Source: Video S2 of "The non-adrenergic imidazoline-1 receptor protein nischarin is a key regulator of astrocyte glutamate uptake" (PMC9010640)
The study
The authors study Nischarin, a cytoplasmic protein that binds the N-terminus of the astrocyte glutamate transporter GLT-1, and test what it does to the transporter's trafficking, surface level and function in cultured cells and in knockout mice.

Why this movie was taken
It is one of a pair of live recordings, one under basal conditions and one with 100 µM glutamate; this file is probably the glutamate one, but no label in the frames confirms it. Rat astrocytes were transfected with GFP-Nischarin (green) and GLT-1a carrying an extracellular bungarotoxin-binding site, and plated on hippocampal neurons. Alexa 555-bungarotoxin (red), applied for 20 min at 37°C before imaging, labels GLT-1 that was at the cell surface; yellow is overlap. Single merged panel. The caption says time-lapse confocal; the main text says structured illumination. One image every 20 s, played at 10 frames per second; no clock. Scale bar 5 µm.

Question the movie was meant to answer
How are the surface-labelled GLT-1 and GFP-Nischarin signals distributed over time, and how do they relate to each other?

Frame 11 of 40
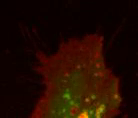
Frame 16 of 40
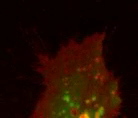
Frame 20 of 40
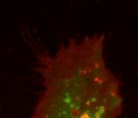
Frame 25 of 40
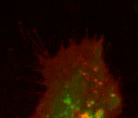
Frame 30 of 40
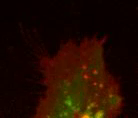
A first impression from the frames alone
A Nischarin-rich, GLT-1-poor patch stays fixed to the substrate while the rest of the cell moves past it. Seen: in early frames (3-7) Nischarin forms a faint strip along the lateral edge ahead of the punctum. From about frames 8-16 a rounded patch roughly 1.5-2 µm wide appears in the lobe behind the punctum. By eye its centre moves no more than a few tenths of a µm to frame 39, while the interior Nischarin cluster shifts about 1 µm from frame 16 and the foremost GLT-1 punctum about 4 µm. The lobe does not retract, and its edge may spread slightly. The dual-labelled punctum slides along the patch border and ends against its inner side. Known: Nischarin binds integrin alpha5. Guess: the patch marks Nischarin at a stable adhesion site that holds the lobe and perhaps docks GLT-1 carriers. A locally thick lobe would also raise cytoplasmic GFP relative to membrane label.

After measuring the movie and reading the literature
Green patch in astrocyte lobe: probably thick cytoplasm
In one cell a faint green patch at the side stays put while the cell's contents slide past; it looks most like a thicker pocket of ordinary cytoplasm, although thickness was never measured.

First, what could not be tested: the movie has no soluble volume marker, z-stack or adhesion marker. The cause of the patch is therefore inferred, and everything here concerns one patch in one cell.

What is seen: the astrocyte's front edge and interior slide rearward while its lateral margins stay nearly still. Beside the right margin, diffuse GFP-Nischarin forms a patch about 2 µm across. Its green signal rises from 33 to about 52 by frame 17, and a search finds it in 4 of 5 time windows. Its lower edge stays within 2 px in 10 of 10 windows, while the interior cluster moves about 2.5 µm. Stage drift is absent.

Two parts of the description weaken. The patch is not generally poor in GLT-1: red is below its surround in only 6 of 33 frames, mostly frames 16-23. And the patch is not uniquely fixed. It keeps its place with the margin it fills, while its upper edge recedes as the forward strip of green drains.

The best reading is local thickness. GLT-1 label reports mainly surface membrane and diffuse Nischarin reports volume, so a thick pocket should gain green with little change in red. Patch green/red stays within the range of diffuse cell body in all 33 frames (never above its 90th percentile), and thin sheet is far lower. Three measurements go against a simple version. Total green in the lobe rises 10-22% before returning to the start, under all 24 region definitions. The ratio exceeds the body median in 11 of 33 frames. The close match to body occurs in one of four windows. Cytoplasm entering the lobe would explain the rise, but so would modest recruitment.

The adhesion guess has no direct support. PMC5803897 says earlier work found that Nischarin does not co-localise to focal-adhesion sites, though in other cells. Nischarin at F-actin-rich protrusions is known in Neuro-2a cells (PMC3546990), so a cortical pool is possible. Docking cannot be judged, because the punctum reaches the patch's inner side only in frames 36-39.

The presumed basal movie shows no such patch (0 of 1), which with one cell each says nothing about glutamate. The source paper's passages read, Figures 1-4 and Figures S2-S4 do not report it.

A soluble far-red protein in the same cell would decide: an equal rise means thickness.

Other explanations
None is excluded by a direct test.
1. Vesicles too small to resolve, or a flattened endosome (about 12%). For: strips in the other movie condense into ring-like bodies. Against: those are red-positive and move; this patch is diffuse and red-neutral.
2. Nischarin held at local cortex or F-actin (about 10%). For: lobe total rises 10-22%; Nischarin at F-actin-rich protrusions in Neuro-2a (PMC3546990). Against: body-range ratio and the return to baseline.
3. Nischarin at a stable integrin adhesion that holds the lobe and docks carriers (about 5%). For: fixed lower edge; alpha5 binding is known. Against: PMC5803897 states that earlier work showed no co-localisation with focal-adhesion sites, in other cell types. No adhesion marker here. The punctum reaches the inner side only in frames 36-39, so docking is untestable.
4. Display, focus or compression (about 8%). For: small merged video with little fine detail; a local focus change cannot be excluded. Against: same edge in 10 of 10 windows, stable channel means.

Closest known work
Nearest: PMC3546990 (passages opened). Nischarin is perinuclear and strong at the leading edge of F-actin-rich filopodia-like protrusions in Neuro-2a cells. Same: peripheral enrichment. Differs: fixed neuronal line, endogenous protein, no lateral patch.
PMC5803897 (passages opened): Nischarin lowers alpha5 at focal adhesions, and cites earlier work that it does not co-localise there. Differs: breast cancer cells and fibroblasts, fixed.
PMC9010640 (source, opened): vesicular GFP-Nisch with GLT-1; no patch.
PMC4682924 (abstract only): Nischarin in rat cortical neurons, not astrocytes; here it is overexpressed.
Left as new: only that, in one live astrocyte, a diffuse green patch kept its lower edge still for about 13 min. No paper on it turned up in 7 searches.

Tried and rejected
- Stage drift: none by filopodia registration.
- Repeated frames: frame 40 repeats the opening, and frame 20 of the other movie resembles its frame 1; excluded from the position and intensity measurements, although the last window of a check does include frame 40 (its median is of 3 frames).
- Bleaching: channel means stable.
- Template tracking of the yellow body and punctum pair failed after frame 24; not used.
- Positive control: the island search also follows the interior cluster moving y 97→102.
- Centroids depend on the window; the lower edge was used instead.
- My first claim that lobe green is merely redistributed was too strong: all 24 region definitions show a 10-22% rise.
- 'Docking': untestable.

